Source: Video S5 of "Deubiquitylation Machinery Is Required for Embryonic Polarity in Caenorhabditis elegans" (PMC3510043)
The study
The authors test what putative deubiquitylating enzymes, which remove ubiquitin from other proteins, do in the one-cell embryo of the nematode Caenorhabditis elegans, in which the centrosome supplied by the sperm gives the cue that sets the anterior-posterior axis.

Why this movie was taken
It is one of a set of live recordings comparing centrosome behaviour in control embryos and in embryos lacking these enzymes. This embryo carries the mutation math-33(tm3561) and was depleted of USP-47 by feeding RNAi. It expresses beta-tubulin fused to GFP (TBB-2::GFP, shown in grey), which labels tubulin and was used to follow the centrosomes. It is a single panel, described as a time-lapse of confocal stacks. Embryos were kept at about 15-16°C. The frame interval and scale are not given for this movie, and no clock or scale bar is visible in the frames supplied. The paper's figures place anterior at the left; whether this movie does is not stated.

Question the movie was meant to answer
Where is the centrosome relative to the cell cortex and the paternal (male) pronucleus when it can first be detected, and how does its position change over time?

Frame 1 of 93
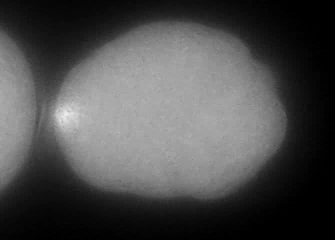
This is a newly fertilised C. elegans egg, in which the oocyte supplies most of the cytoplasm and the sperm brings a pronucleus and a pair of centrioles. Normally the egg finishes meiosis with a small acentriolar spindle at the cortex, usually at the future anterior. The sperm centrioles then recruit pericentriolar material and nucleate microtubules. The centrosome, near the cortex, locally lowers actomyosin contractility and promotes PAR-2 loading, marking the posterior. Here MATH-33 is mutant and USP-47 depleted, so the recording asks whether losing two putative deubiquitylases alters where the centrosome sits relative to cortex and male pronucleus when it first appears, and whether it stays there.

At this moment the embryo is probably still in meiosis. TBB-2::GFP is concentrated in one broad, fuzzy patch against the cortex at one pole, most likely the meiotic spindle, while the rest of the cytoplasm holds diffuse tubulin, largely unpolymerised. An early sperm aster is the alternative, and later frames should separate them: a spindle remnant should fade, whereas centrosomes should sharpen and become paired. No compact centrosomal focus and no tubulin-poor pronucleus is visible elsewhere, so the centrosome's starting position cannot yet be read. If the patch is the spindle, that pole is probably anterior.

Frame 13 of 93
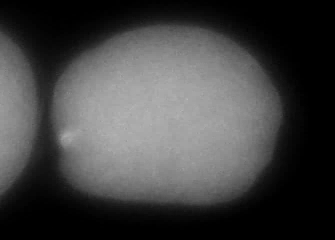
The egg's meiotic spindle becomes compact, then shortens and loses most of its microtubules, as acentriolar spindles do through anaphase. The broad TBB-2::GFP cloud tightens into an intense body pressed against the cortex, its tubulin excess nearly doubling in one frame; a step this quick probably includes a turn of the spindle or a small focus change as well as condensation. It then shrinks and dims steadily over frames 2-7, holds briefly as a small body, and fades to a faint smear with a wisp pointing inward, so some microtubules may remain. It drifts slightly along the cortex but stays at the same pole. Assembly followed by shortening and loss argues against a maturing sperm aster, which should gain microtubules and become paired. In wild type, APC/C activation and falling CDK-1 activity drive this sequence. This is probably meiosis II, but if it was meiosis I, a second spindle should form at the same site. Chromosomes are unlabelled and no polar body can be resolved.

The outline at the opposite pole becomes smoother, probably from changing cortical contractility. No centrosomal focus or pronucleus is visible yet, so the sperm centrioles still hold too little tubulin to detect, or lie out of focus.

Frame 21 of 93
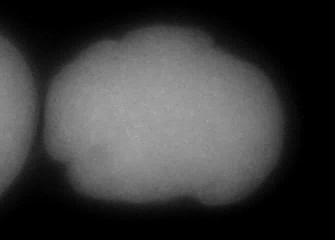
The egg brings meiosis toward its end and its cortex becomes strongly contractile. The remaining spindle tubulin is now a short, bright streak at the cell margin, inside a notch, which fits a central-spindle or midbody remnant at polar body extrusion, although the body itself is unresolved. The streak is sharp in frames 16 and 19 and missing in 17-18 and 20-21; the egg's outline blurs when it appears and sharpens when it goes, so it lies outside the mid-plane and its absences are focus, not disassembly. No second spindle forms, which favours meiosis II. A faint tubulin-poor area appears just inside that site from frame 18, probably the oocyte pronucleus re-forming its envelope.

Ruffles start near the opposite pole, spread around the egg, and coalesce into fewer, deeper furrows, probably driven by RHO-1-activated actomyosin. That pole then rounds and smooths, and one flanking furrow retreats from it, while the furrow on the other side does not. This could be early posterior relaxation and cortical flow, but the one-sided shift makes it tentative. No centrosome or male pronucleus is detectable there, so the cue's position remains unknown.

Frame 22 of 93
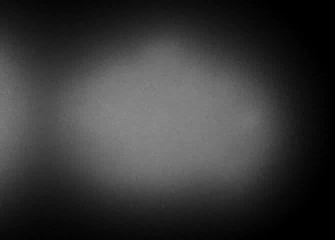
The egg shows no cell change that can be read confidently here. The cortex of this egg and its neighbour blur together in one frame, so the focal plane has moved toward the egg's upper or lower surface. The apparent loss of ruffles and of the tubulin-poor area near the meiotic site therefore says nothing about cortical relaxation or the oocyte pronucleus.

The new plane does offer one tentative candidate for the polarity cue: a faint, small concentration of TBB-2::GFP just inside the pole opposite the meiotic site, the presumptive posterior. The sperm centrosome could look like this as its centrioles begin to recruit pericentriolar material and nucleate microtubules, and it may have been missed earlier because it lay outside the plane. The signal barely exceeds the background, however, and could be uneven cytoplasmic tubulin. A centrosome should persist, brighten and eventually resolve as a pair. No male pronucleus is visible, and the blurred edge prevents a reliable estimate of distance to the cortex.

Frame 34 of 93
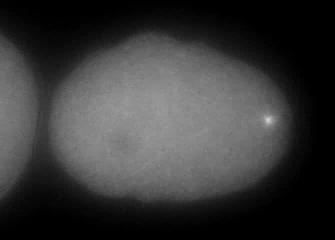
The sperm-derived centrosome is now active at the pole opposite the meiotic site, confirming the tentative focus and making that pole the presumptive posterior. TBB-2::GFP is a clear focus from frame 23 and resolves for about a frame as two touching spots, probably the duplicated centrosomes, then becomes a brighter focus with a short aster, as expected when pericentriolar material recruits tubulin and nucleates microtubules. It dims or vanishes with changes of focal depth, which could also hide a partner. It starts about a tenth of an egg length from the pole, shifts slightly outward over frames 23-26 in a steady focal plane, then holds at 0.07-0.08 without moving inward: close to the cortex but separated from it. In wild type, centrioles move toward the cortex around the end of meiosis II (PMC6417861), and a late part of that move would look like this. No male pronucleus is resolved beside it.

The oocyte pronucleus is a clear tubulin-poor disc toward the anterior and has hardly migrated. Ruffles and furrows fade and the posterior becomes smooth and tapered, consistent with local relaxation near the cue, although anterior ruffling also weakens. The meiotic streak, bright at 23, broadens and fades by 26 with the outline equally sharp, so its last microtubules are probably disassembling as the centrosome becomes active.

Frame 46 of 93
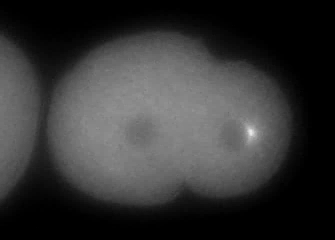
The centrosome and probable male pronucleus, which were well apart, come together. The pronucleus appears as a second tubulin-poor disc just posterior of mid-egg, about a third of an egg length from the visible centrosome. In wild type, ZYG-12, SUN-1 and dynein hold the two together; here that link was absent, lost or late, at least for the centrosome in view, since a partner out of focus could still sit on the pronucleus. The two approach each other from frame 37, the disc moving posteriorly and the centrosome leaving its cortical position from 39, before they touch. Their centre spacing falls from 0.36 to about 0.2 of an egg length, then halves in one fast step at 41-42, and stays at 0.08-0.09 from 43. The pronucleus travels nearly twice as far as the centrosome. Dynein hauling along aster microtubules probably drives this, because it would draw both inward toward each other, perhaps helped by posteriorward cytoplasmic flow.

The centrosome ends about twice as deep, as its aster grows and spreads along the pronuclear surface, perhaps as paired centrosomes separate. The oocyte pronucleus has moved modestly posteriorly. A pseudocleavage furrow deepens from both sides behind it, suggesting anterior-posterior contractile asymmetry although the pronucleus was detached; PAR proteins are unlabelled.

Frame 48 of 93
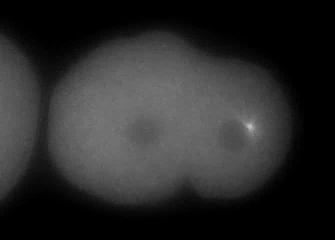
The male pronucleus and centrosome now stay joined, which suggests that the late encounter produced a stable attachment rather than a passing contact. The TBB-2::GFP focus shifts a short way around the pronuclear surface, off the posterior-facing side and toward one flank, while its distance from the pronuclear centre and its depth below the posterior cortex barely change. Dynein on the nuclear envelope could slide the centrosome this way, or the pronucleus and aster could be turning together. One member of a separating pair moving along the envelope is also possible, but no second focus is resolved. Microtubules drawn out along the envelope fit any of these. The aster's dimming is not evidence of microtubule loss, since the cytoplasm and neighbouring egg dim too.

The pseudocleavage furrow becomes asymmetric: one side remains a sharp cleft while the other broadens into a shallow slope, probably from uneven cortical contractility, though focus may contribute. The oocyte pronucleus shows no clear net migration, so pronuclear meeting is still ahead.

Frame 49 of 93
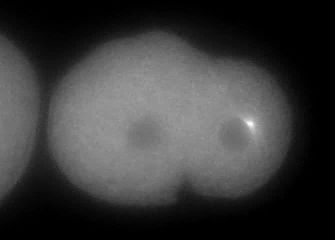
The male pronucleus and centrosome hold their attachment, and the pair makes no net progress toward the oocyte pronucleus or away from the posterior cortex. The TBB-2::GFP focus edges only slightly farther toward the same flank, too little to choose between sliding along the envelope and rotation of the whole complex. Its microtubules now form a clearer crescent against the pronucleus, with arms running both ways from the focus. This fits an aster held close to the envelope, probably by dynein, or an unresolved pair beginning to spread; no second focus is visible. The brighter aster does not show microtubule growth, because the cytoplasm and neighbouring egg brighten with it.

The pseudocleavage cleft on the sharp side persists and perhaps cuts slightly deeper, while the opposite side remains a shallow slope, so the cortex probably still contracts unevenly. The oocyte pronucleus stays anterior to the furrow, so its main posterior migration has yet to begin.

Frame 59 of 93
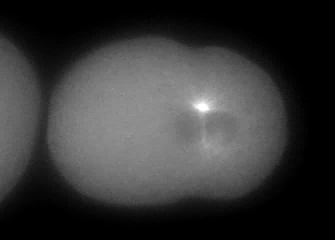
The oocyte pronucleus makes its main posterior migration and meets the male pronucleus, bringing the two genomes together. It travels about a fifth of an egg length, fastest in the middle of the interval, while the male pronucleus shifts only slightly anteriorly. Contact comes about two-thirds of the way toward the posterior pole, as in wild type, so late centrosome attachment did not prevent capture. Dynein on the oocyte pronucleus probably walks it along astral microtubules toward the centrosome.

The centrosome rounds the male pronucleus and settles at one end of the junction, moving much farther than that pronucleus. Dynein-driven sliding or rotation could explain this. A tubulin streak now runs along the junction to a diffuse patch at its far end, perhaps an out-of-focus partner centrosome or simply bundled microtubules. The aster brightens while the cytoplasm does not, consistent with pericentriolar maturation before mitosis, though focus may contribute.

The pseudocleavage furrow persists until just before contact, then relaxes quickly, so cortical contractility is falling.

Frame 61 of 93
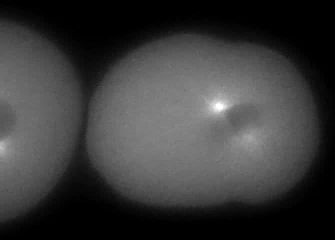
The joined pronuclei and their centrosomes begin to turn and centre, the step that lines up the future spindle with the anterior-posterior axis. Frame 60 is blank and the whole field has shifted by frame 61, so movement is judged against the egg's own poles and the speed of the turn cannot be read. The line through the two asters lay nearly across the egg and now lies at roughly 45 degrees to its long axis. The line between the pronuclei tilts by a similar amount, so the complex probably turns as a unit. The brighter centrosome leads anteriorly by about a tenth of an egg length while its partner moves slightly posteriorly, giving a small net anterior advance. In wild type, dynein pulling on astral microtubules, in the cytoplasm and at the cortex, drives this.

The diffuse patch at the far end of the junction is now a distinct aster, which supports the partner-centrosome reading over bundled microtubules. Aster spacing widens modestly, from about 0.16 to 0.20 of an egg length, probably as the pair comes into one plane or separates further around the pronuclei, so this is not spindle elongation. The oocyte pronucleus is fainter, probably from tilt or focus rather than envelope breakdown. The pseudocleavage furrow keeps relaxing, leaving one shallow dent.

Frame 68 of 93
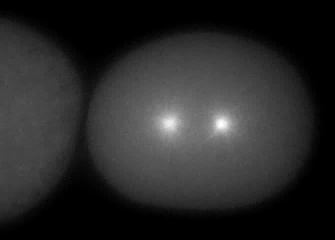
The centrosome-pronuclear complex finishes centring and rotating, and the zygote then enters mitosis. The line between the asters turns steadily from about 45 degrees until it lies along the anterior-posterior axis. Their midpoint moves from nearly two-thirds of the way toward the posterior to mid-egg, quickly at first, then slowly and slightly past centre. Dynein pulling on astral microtubules probably drives both, so late centrosome capture did not prevent normal alignment. Aster spacing grows slightly, then plateaus, so the spindle is not yet elongating.

The pronuclei come to look like one tubulin-poor disc, probably because they overlap in depth, consistent with tilt having made the oocyte pronucleus faint. The disc then brightens inside, and a frame later tubulin fills the region. With both asters still sharp, this fits nuclear envelope permeabilisation and breakdown better than lost focus, though focus could contribute. Spindle fibres are not yet resolved. The pseudocleavage dent disappears before alignment finishes, leaving a smooth, relaxed cortex.

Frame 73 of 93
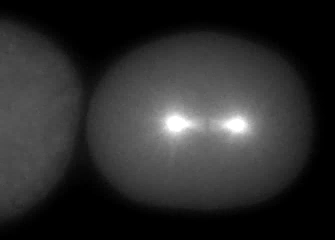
The zygote builds its first mitotic spindle and starts shifting it toward the posterior. Both centrosomes gain TBB-2::GFP, quickly at first and then to saturation, while the neighbouring egg barely changes, so mitotic recruitment of pericentriolar material and tubulin is likely. Microtubules from each pole then form tapered half-spindles facing each other across a narrow tubulin-poor band, most likely the chromosomes congressed at a metaphase plate, though they are unlabelled. Spindle assembly supports the earlier reading of nuclear envelope breakdown.

The poles hold their spacing, or close slightly, before separating from about 0.22 to 0.27 of an egg length and levelling off. The dark band stays narrow, so this is spindle assembly rather than anaphase. The spindle midpoint moves from just anterior to just posterior of mid-egg, with both poles stepping posteriorly at the end. In wild type, PAR-dependent enrichment of GPR-1/2 and LIN-5 strengthens posterior dynein pulling; a similar imbalance probably acts here, suggesting polarity formed despite late centrosome capture.

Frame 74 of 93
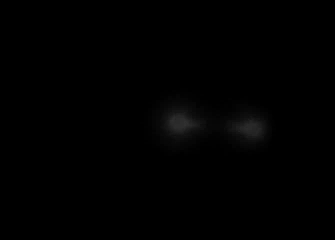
The zygote begins stretching its spindle quickly, probably anaphase onset. The poles separate from about 0.27 to 0.32 of the last visible egg length in one frame, after levelling off at metaphase. The posterior centrosome accounts for most of this, while the anterior one shifts only slightly the same way, so the midpoint moves farther posterior. In wild type, cohesin cleavage frees the sister chromatids, and cortical GPR-1/2, LIN-5 and dynein pull harder on the posterior aster; a similar imbalance would explain this step. The egg outline is lost, so a shift of the whole field could exaggerate the asymmetry but not the elongation.

The gap between half-spindles also looks wider, but weak central fibres may have fallen below detection, and unlabelled chromosomes leave their separation unproven. The dimming does not show microtubule loss, because the neighbouring egg and cytoplasm disappear too, which points to recording intensity. No longer saturated, the anterior centrosome appears slightly rounder and brighter than the posterior one.

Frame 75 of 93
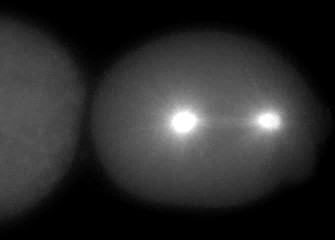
The zygote continues anaphase, lengthening its spindle and carrying it farther posterior. The poles reach about 0.38 of an egg length apart. The posterior centrosome again does most of the moving, while the anterior one shifts slightly the same way, so the midpoint now lies clearly posterior of mid-egg. This repeated asymmetry supports stronger posterior cortical pulling, probably by dynein through GPR-1/2 and LIN-5; the neighbouring egg shifts far less than the posterior pole does, so field drift explains little of it.

The posterior pole also swings sideways, removing the spindle's few degrees of tilt. That could be one swing of the wild-type anaphase rocking, but a single step does not establish oscillation. Weak tubulin fibres span the gap between the poles, probably the central spindle, with unlabelled chromosomes presumably moving apart. The anterior aster remains rounder and larger than its partner. A dim lobe bulges from the posterior pole, mostly to one side of the spindle axis, beyond the egg's smooth metaphase outline. This is probably the cortex pushing locally into space under the eggshell, though movement during the exposure could also produce it. No cytokinetic furrow is clear yet. TBB-2::GFP returns in both eggs together, so the preceding dimming was a recording effect.

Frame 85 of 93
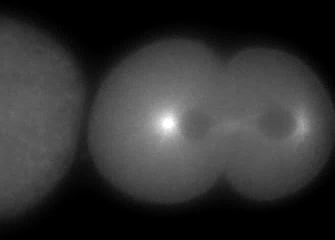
The zygote completes anaphase and enters telophase and cytokinesis, forming a larger anterior cell (presumptive AB) and a smaller posterior one (P1). The poles separate from about 0.38 to 0.57 of an egg length, quickly at first and mostly through posterior movement. The spindle tilts by about 9 degrees in frame 76, its two poles swinging to opposite sides, and is level again one frame later. This fits one undersampled swing of wild-type anaphase rocking, in which cortical motors on opposite sides compete for astral microtubules, but one excursion does not show a repeated oscillation. A furrow cuts in from both sides posterior of mid-egg, shallow at 77, much deeper one frame later and then advancing slowly, probably driven by a RHO-1-activated actomyosin ring. The egg lengthens by about a tenth at its posterior end as it constricts. Membrane is unlabelled, so closure cannot be judged.

The posterior aster flattens crosswise and dims, while the anterior one stays compact but shrinks. In wild type, posterior pericentriolar material also deforms mainly across the embryo during disassembly, with cortical pulling contributing (PMC5829501). The steady neighbouring egg argues against a recording effect.

Two tubulin-poor discs appear beside the poles, consistent with re-formed nuclei excluding tubulin; the posterior one rounds up and both move toward their centrosomes. Weak tubulin between them is probably the central spindle. Asymmetric division thus goes ahead despite late centrosome capture.

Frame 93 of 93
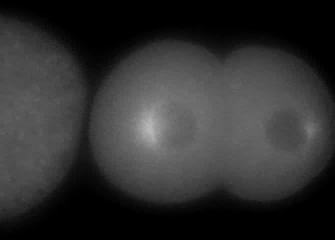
The zygote finishes telophase and its daughters pass into early interphase. The weak tubulin bridge between the nuclei fades below detection, so the central spindle is probably disassembling or compacting into a midbody. Both nuclei enlarge, as expected once import resumes through new envelopes. The side clefts become shallower while the nuclei stay apart, so AB and P1 are probably flattening against each other rather than re-fusing, though unlabelled membrane cannot prove closure.

The posterior aster loses its crescent and dims to a small focus, then spreads slightly, fitting loss of mitotic pericentriolar material around persisting centrioles. The anterior aster first shrinks and dims, then abruptly broadens crosswise along its nucleus and shifts anteriorly. This could be late cortical pulling on loosening material or a duplicated pair separating; two foci are not resolved, and a focus shift may contribute.

This embryo, whose early centrosome lay near the posterior cortex but apart from the male pronucleus, thus still divided asymmetrically. The movie does not show how the centrosome contributed, because PAR proteins and cortex are unlabelled.

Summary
The sperm centrosome marks the posterior of the egg, then organises the microtubules that unite the pronuclei and divide the zygote. No frame interval is given, so times are frame numbers. The egg finished meiosis at the presumptive anterior while its cortex ruffled (frames 1-21), and its last spindle tubulin faded by 26. A centrosomal TBB-2::GFP focus was suspected at frame 22 and clear at 23, close to the opposite cortex, where the egg became smooth and tapered. A probable male pronucleus appeared well away from it at 35, and the two approached each other and joined at 42-43. The oocyte pronucleus then migrated posteriorly and met the male pronucleus at about 56. The complex rotated and centred (61-68), probably pulled by dynein. After probable envelope breakdown, a spindle formed by 73, elongated mainly through posterior-pole movement with one brief swing (74-85), and the egg cleaved into a larger presumptive AB and a smaller P1. By 93 both nuclei had enlarged and the asters had loosened. PAR proteins and chromosomes were unlabelled.

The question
Largely answered for the centrosome in view. When first clear (23), it lay about a tenth of an egg length from the presumptive posterior pole. It shifted slightly outward, then held at 0.07-0.08 until 38. No male pronucleus was visible beside it. One resolved at 35, about 0.36 of an egg length away. From 37-39 the two moved toward each other and touched at 42-43, the centrosome ending about twice as deep. It then rounded the pronuclear surface to the junction (46-59), and the pair centred and aligned (61-68). In the study's control TBB-2::GFP recording, the first focus lies much closer to the cortex, at about 0.02 of an egg length, with a pale pronucleus soon visible beside it, and two asters flank the pronucleus well before the pronuclei meet. Here the partner was not seen until about 56. First detection is uncertain because focus varied; cortex and envelope were unlabelled, depth and scale were missing, and this compares single embryos.

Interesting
1. The detached centrosome was later captured by the male pronucleus (35-43). Loss of the deubiquitylases might weaken or delay ZYG-12/SUN-1/dynein attachment. Separation of the visible centrosome is clear, its cause unknown; another recording of the same genotype shows the centrosome on the pronucleus, far from the cortex, so detachment is not invariable. Test: image envelope, centriole and ZYG-12 markers in full stacks, in controls, single and double depletions.

2. At pronuclear meeting, one centrosome was much brighter than its diffuse partner, yet both were strong by 64. Maturation could be unequal, or the partner could have been elsewhere, but focal depth is the likelier explanation. Test: measure SPD-5 and gamma-tubulin in summed stacks.

3. The posterior aster flattened and dimmed by 85, whereas the anterior one broadened along its nucleus only near 93. Stronger posterior pulling, or asynchronous pericentriolar disassembly, could explain this. The difference is fairly clear, the mechanism is not, and wild-type embryos show similar posterior flattening (PMC5829501). Test: follow SPD-5 and centriole markers after GPR-1/2 depletion, with controls.

